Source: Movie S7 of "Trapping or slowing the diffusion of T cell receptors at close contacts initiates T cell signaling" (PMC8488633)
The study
The authors attach different Fab- or ligand-based adducts to the TCR of living T cells, let the cells settle on glass-supported lipid bilayers that mimic an antigen-presenting cell, and test how each adduct affects TCR position, mobility and signalling.

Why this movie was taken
It is one of three time-lapse movies of the cell/bilayer interface, one per Fab adduct. Here Jurkat T cells carry UFabRO, an anti-CD3ε (UCHT1) Fab extended with the CD45RO extracellular region (about 21 nm), without the His tag that would tether it to the bilayer. Three panels show the same field: left, TCR on the cell, labelled by TMR-UFabRO (green); middle, Alexa 488-CD58 (blue), the bilayer ligand of the T cell adhesion protein CD2; right, Alexa 647-ICAM-1 (red), also on the bilayer. Bleach corrected. Imaged at 0.5 Hz; printed clock (min:s) runs 00:00 to 19:56. Scale bar 5 µm.

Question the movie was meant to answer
How are TCR, CD58 and ICAM-1 distributed relative to one another at the interface, and how does this change over time?

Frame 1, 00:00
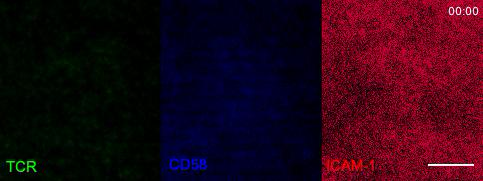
No T cell has yet reached this stretch of fluid bilayer, which stands in for an antigen-presenting cell, so the system starts without any contact. The TCR label shows only a faint, patchy haze with no cell outline, probably noise. CD58 and ICAM-1 are spread across the bilayer with no clear accumulation or exclusion, as expected of ligands still diffusing freely; the fine ICAM-1 grain is probably noise too.

Two adhesion systems will build the interface. CD2 on the T cell binds CD58, and from other work this short pair holds the membranes about 13–15 nm apart [PMC12146755, PMC11969063]. The integrin LFA-1 (20–25 nm) binds ICAM-1 (about 19 nm) [PMC10036606], so that pair spans a wider gap, roughly 40 nm when extended. Tight CD2–CD58 zones normally admit the small TCR and exclude tall proteins such as the phosphatase CD45, which favours net phosphorylation of the TCR.

Here each labelled TCR carries an anti-CD3ε Fab extended by the roughly 21 nm CD45RO ectodomain. Without its His tag, UFabRO should not anchor to the bilayer, so any sorting of TCR should reflect bulk and fit in the gap rather than ligand binding. The experiment asks whether the enlarged TCR can enter CD58-rich close contacts or is pushed out of them, perhaps toward ICAM-1 regions.

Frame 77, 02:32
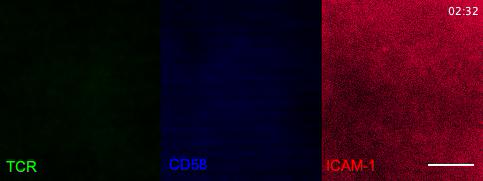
The bilayer is still waiting for its first T cell: over two and a half minutes CD58 has not collected into a CD2-bound zone, ICAM-1 has not been gathered or excluded with a sharp border, and the TCR label stays at a barely detectable, diffuse level. With no CD2 or LFA-1 present to trap them, the bilayer ligands probably keep diffusing and any local unevenness relaxes.

The broad ICAM-1-poor area was already there at the start and changes only slowly and slightly, with no matching rise in CD58 or TCR, so it more likely reflects uneven illumination or bilayer density than exclusion by a close contact. This stretch therefore serves as a pre-contact baseline and does not yet test how the enlarged TCR is sorted.

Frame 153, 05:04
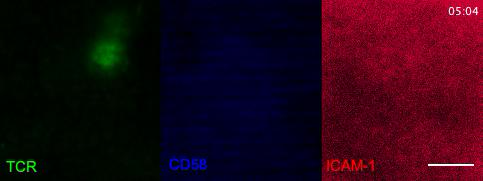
A Jurkat T cell is now making its first, exploratory approach to the bilayer. Its labelled TCR appears at the field edge by 04:14, slides about 3 µm along that edge over the next 40 s, then jumps roughly 3 µm inward between 04:54 and 05:04, ending as a blurred patch roughly 3 µm wide.

The patch is much smaller than a Jurkat cell, so probably only a protrusion or the cell's lowest surface is near the glass. Slow sliding followed by a jump suggests a cell that probes while weakly held, lets go, and drifts or rolls to a new place. The fainter tail behind it lies where the patch had just been and fades there, so it is probably carried over by time-averaging of the recording rather than membrane trailing behind.

CD58 has not accumulated under the patch and ICAM-1 shows no matching gain or loss, so neither CD2 nor LFA-1 has visibly trapped its ligand. The brighter TCR therefore probably reports membrane coming close to the bilayer, not receptor sorting by size.

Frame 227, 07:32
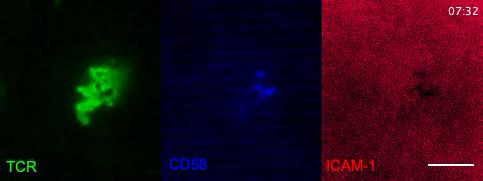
The T cell has now attached and begun sorting molecules by size: its CD2 gathers CD58 into small close contacts that exclude both the enlarged TCR and ICAM-1. The cell drifted a further 3 µm and stopped by about 05:40, before any CD58 accumulation was visible, so weak or sparse bonds probably held it first. A faint CD58 spot appears at about 06:14 and a second by 06:32. By 06:42 both coincide with gaps in TCR and ICAM-1, and by 07:32 they have multiplied and partly merged.

The membrane should lie closest to the bilayer where CD2 is bound, so missing TCR there argues for exclusion rather than membrane lifting away. The roughly 21 nm extension on the TCR probably does not fit the narrow gap. TCR stays bright around these contacts, yet ICAM-1 is not visibly enriched there, so LFA-1 binding remains unproven.

Meanwhile the cell pushes out a thin, TCR-labelled protrusion from about 06:42, which lengthens by more than 1 µm and broadens into a lobe by 07:20, probably through actin-driven spreading. A separate TCR patch, probably part of another cell, touches at the field edge from about 07:00 and is fading by 07:30 without visible CD58, so not every touch becomes adhesion.

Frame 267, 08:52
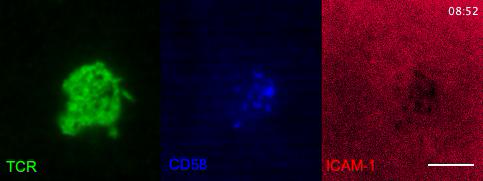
The T cell spreads quickly and adds close contacts, but TCR and CD2–CD58 still occupy separate parts of the interface. Between about 07:58 and 08:26 its separate lobes widen and the gaps between them fill, making a nearly continuous sheet. Spreading then speeds up, taking the footprint from about 48 to 61 µm² by 08:52. Actin-driven protrusion probably powers this.

CD58 foci increase to around ten. The partly merged contacts first rearrange into a curved band, then resolve mostly into separate spots by 08:52, so the earlier merging did not last. The clearest foci still match dips in TCR and ICAM-1, supporting size exclusion, though the smallest holes are blurred by the optics.

The newest margin, opposite the strongest CD58 focus, is TCR-bright but CD58-poor, so membrane probably spreads before tight contacts form beneath it. ICAM-1 is still not enriched there, giving no sign of extensive LFA-1 binding. From about 08:12, a thin TCR-bearing process lengthens beside the CD58-rich edge, probably a filopodium or microvillus touching the bilayer, and a small outlying TCR patch touches down near the lower margin by 08:46.

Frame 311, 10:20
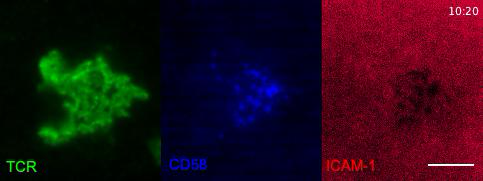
The T cell now spreads by pushing out separate lobes while its CD2–CD58 contacts multiply behind them. Two TCR-bright lobes extend about 2 µm from the CD58-poor side, the upper one starting faster and both still lengthening at 10:20, while the margin between them stays concave. Opposite, the thin process noted earlier becomes the tip of a broad, pointed extension. A smaller upper protrusion appears by 09:22, then partly withdraws, and the small outlying TCR patch fades. Local actin assembly probably drives the outgrowth, with sites lacking adhesion retracting.

CD58 foci roughly double in number and fill much of the central footprint, matched by a growing cluster of ICAM-1 holes. Enlarged TCR there thins into a mesh, consistent with its confinement to membrane between close contacts, though individual gaps are hard to resolve. Faint CD58 foci appear beneath the upper lobe only by 10:06–10:20, after it extended, supporting spreading before tight contact. ICAM-1 remains unenriched beneath the lobes.

Another TCR-labelled cell, or part of one, enters at the field edge around 09:50.

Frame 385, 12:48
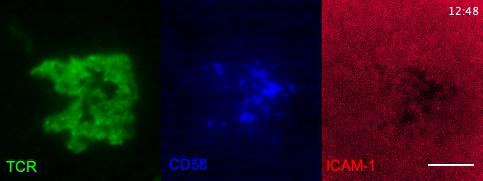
The T cell is now consolidating its close contacts: neighbouring CD2–CD58 foci grow or merge, and the enlarged TCR is cleared from wider zones. A distinct TCR gap marks the strongest focus by about 10:46 and joins neighbouring gaps by 12:48, when that focus has become an elongated patch. A second gap opens over the lower CD58 cluster between 11:58 and 12:24. Dense CD58 spreads from about 5 to 8 µm², while TCR over it falls from about 70% to 60% of that in surrounding membrane. ICAM-1 is depleted at both sites, and the bound CD58 argues against membrane lifting. Coalescence probably lowers the cost of bending membrane around many small contacts, perhaps helped by actin flow.

The two lobes lengthen until about 11:10, then narrow or shorten, while the pointed extension opposite blunts and the cell broadens, adding small protrusions along its lower margin by 12:24. The footprint holds near 100 µm², so growth has given way to redistribution. CD58 foci firm up beneath the lower lobe by about 10:50, again after it spread. TCR still forms no central cluster, and ICAM-1 no enriched ring.

Nearby touches stay provisional: the edge patch leaves by about 11:20, and from about 11:40 a thin TCR-bearing process, probably another cell's, appears beyond the upper lobe without gathering CD58.

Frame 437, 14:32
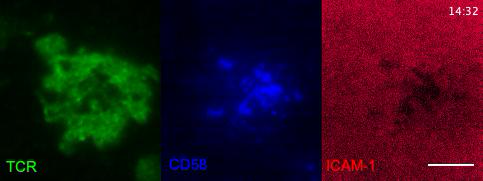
The T cell renews its spreading while CD2-bound CD58 gathers into larger close contacts, so the earlier shift to pure redistribution was temporary. TCR-bearing membrane largely fills the notch between the two lobes by 14:14–14:32, and the opposite margin advances about 2 µm, mostly after 13:22. This outer membrane holds little CD58, again suggesting that actin-driven spreading comes before tight adhesion.

The central CD58 foci form a broader, connected patch. TCR clearance there is not steady: the gap at the strongest focus becomes less distinct by 13:40, then a wider TCR-poor zone with small TCR-bright islands is clear by 14:32. Contacts are probably rearranging, letting TCR-bearing membrane persist between them. CD58 foci beneath both lobes also grow, and each now matches a local TCR dip and an ICAM-1 hole, showing that exclusion occurs wherever close contacts mature. ICAM-1 remains unenriched.

A TCR patch returns and enlarges at the lower field edge, with faint CD58 accumulation from about 14:00, probably another cell starting adhesion. A dim TCR haze, probably a second neighbour, spreads in at the opposite edge after about 13:10 and meets the upper lobe's tip by about 14:00 without visible CD58.

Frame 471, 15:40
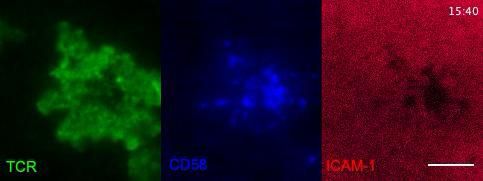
The T cell condenses its main CD2–CD58 contact while pulling its footprint into a more angular shape. By 15:18 the diagonal CD58 band has largely resolved into a compact patch and a separate round focus, and ICAM-1 holes follow this new pattern. ICAM-1 recovers along part of the old band, so its exclusion is locally reversible and tracks CD2 bonds.

The enlarged TCR inside the central contact also rearranges: its bright islands fade by about 15:18, then TCR-bearing membrane encroaches on the side facing the two lobes, leaving a smaller gap over the main patch. This supports lateral sorting by close contact rather than permanent clearance.

The margin advances away from the lobes and toward the neighbouring cell, while both lobes become pointed and the notch between them reopens. CD58 foci now reach near both tips, so adhesion probably pins them while cortical tension draws back the membrane between. The neighbour's CD58 focus strengthens, supporting adhesion there. ICAM-1 remains unenriched.

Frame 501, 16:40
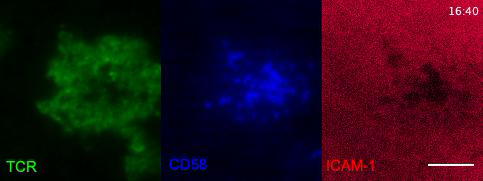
The T cell rounds out its footprint while its main close contact loosens from a compact patch and a separate round focus into a broader network. From about 16:10, CD58 foci fill the space between the two, and by 16:40 they form one connected, lumpy patch. ICAM-1 holes follow, joining into a wedge, so CD2 bonds are probably breaking and re-forming locally rather than condensing steadily, and the compaction noted earlier was temporary.

Enlarged TCR still stays low over this zone, with a small side gap appearing by 16:20 beside a persistent TCR-bright spot. The central gap is less distinct by 16:40, but TCR signal is also weaker across the cell, so its partial refilling is uncertain.

The margin above the central contact advances up to about 2 µm, mostly after 16:10, while the lower margin draws back, leaving a narrower TCR-bearing link toward the neighbour. Actin-driven spreading and contraction probably balance here. The neighbour's CD58 focus stretches into a fainter streak, suggesting its adhesion is also remodelling. ICAM-1 remains unenriched.

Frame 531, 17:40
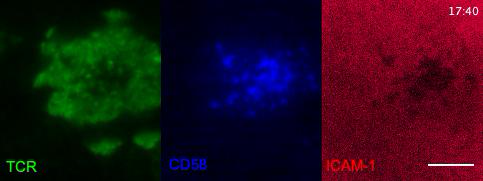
The T cell draws its main CD2–CD58 foci into a denser, curved patch while its margin detaches from some sites and probes others. ICAM-1 loss over this patch becomes rounder, and smaller TCR gaps join into one broader clearing by 17:30–17:40, with a few TCR-bright islands inside. The weaker central gap at 16:40 was therefore not lasting refilling, which favours continued exclusion of the enlarged TCR.

The lower lobe blunts and retracts about 1 µm, mostly after 17:10, and its outermost CD58 focus shifts inward with it. Because CD58 moves in a fluid bilayer, retracting actin could drag bound CD2–CD58, though bond turnover could look similar. A new point extends about 2 µm between the lobes.

Above, membrane pushes out by 17:10, then narrows, leaving a nearly separate TCR patch. Below, the link toward the neighbour thins and breaks by about 17:20, the neighbour's CD58 streak fades and its TCR area shrinks to a bright rim, suggesting partial detachment. From about 16:50 a new TCR patch grows in the space between them without clear CD58, probably a protrusion touching down, though its owner is uncertain.

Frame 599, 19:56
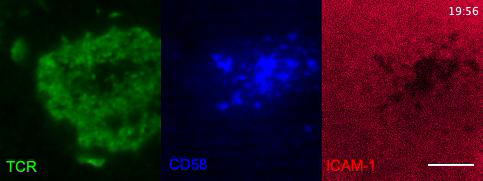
The T cell now joins its outlying contacts into one broad footprint, while CD2–CD58 contacts still exclude the enlarged TCR. The lower TCR patch enlarges by 18:02, meets the patch at the field edge by 18:26, and sends bridges to the main footprint by about 18:30. The cleft between them mostly fills by 19:34. This joining suggests that the lower patch, and perhaps the edge patch treated as a neighbour until now, were lobes of the same cell, although tightly abutting cells remain possible. The small TCR gaps left in the former cleft largely lack CD58, so there the membrane is probably still off the bilayer.

The upper lobe's tip reaches out more than 2 µm as a thinning process, then separates by about 19:08. Its TCR patch keeps enlarging, so it probably still touches while its connection has lifted or retracted. The notch between the original lobes fills by 19:10.

Dense CD58 widens to about 21 µm², with TCR over it near 55% of that in surrounding membrane and ICAM-1 lost beneath it at 19:56. The central clearing looks sharper from 18:48, perhaps partly from better focus. Small TCR puncta become more numerous from about 18:30 but do not collect, and no central TCR cluster or ICAM-1 ring has formed, consistent with size-based exclusion dominating this interface.

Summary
The T cell builds its interface by coupling membrane spreading to adhesion. CD2 binds CD58 and, from other work, holds the membranes about 13–15 nm apart [PMC12146755, PMC11969063], too narrow for tall molecules to enter easily. Until about 04:14 no cell was evident. A TCR-bearing patch then slid and jumped inward, stopping by about 05:40. CD58 first gathered at 06:14. By 06:42 its foci matched gaps in the enlarged TCR and in ICAM-1.

The cell then spread by lobes, probably driven by actin, and CD58 contacts appeared beneath them later. From 10:46 to 12:48 contacts joined and TCR clearings widened. Between 14:32 and 17:40 the main contact merged, compacted, loosened and gathered again, with ICAM-1 loss following, while TCR over dense CD58 stayed near 60% of that in surrounding membrane. Lobes meanwhile advanced and retracted. After 18:00 separate TCR areas joined into one broad footprint, with a central TCR clearing still over dense CD58 at 19:56.

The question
The movie answers the distribution question clearly for large contacts, and partly for small ones. CD58 concentrates in contacts where enlarged TCR and ICAM-1 are both reduced, ICAM-1 to about half its outside level. The relation appears by 06:42, widens at 12:48, rearranges at 15:40 and persists at 19:56. TCR occupies the surrounding membrane, with some bright islands between contacts. ICAM-1 stays at or slightly below background there, so TCR and ICAM-1 share exclusion without visibly co-clustering. Small TCR gaps are blurred, and TCR is thinned rather than proven absent. The companion movie with UFab, which lacks the extension, supports size as the cause: CD58 contacts exclude ICAM-1 there too, but TCR stays high in them. That is one cell per adduct, so proof needs many cells.

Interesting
First, TCR-bearing margins spread before CD58 gathers beneath them (08:52, 10:06–10:20). Protrusion may therefore not require strong CD2 binding. Moderately sure of the order, less of the cause; test with CD2 blockade, an actin reporter and Arp2/3 inhibition.

Second, ICAM-1 is excluded but never visibly enriched, although the footprint spreads widely. Jurkat E6.1 cells have little LFA-1 [PMC8343233], but in the companion movie with tethered UFabROH6, ICAM-1 rises to about 1.3–1.5 times background under the spreading cell, so LFA-1 here may be inactive because this untethered Fab signals weakly. Confident about the absence of enrichment, less sure why; test by activating LFA-1 with Mn²⁺ or blocking it, while imaging calcium.

Third, close contacts remodel reversibly without steady inward flow: ICAM-1 returns where CD58 leaves (15:40), and an outer CD58 focus shifts inward as its lobe retracts (17:10–17:40), yet CD58 shows no net movement toward the centre, unlike the early inward movement with UFab. Actin may drag bound CD2 locally, or bonds may turn over and re-form. Moderately sure of the remodelling, unsure of the mechanism; test with single-molecule CD58 tracking, photobleaching, and acute actin or myosin inhibition.

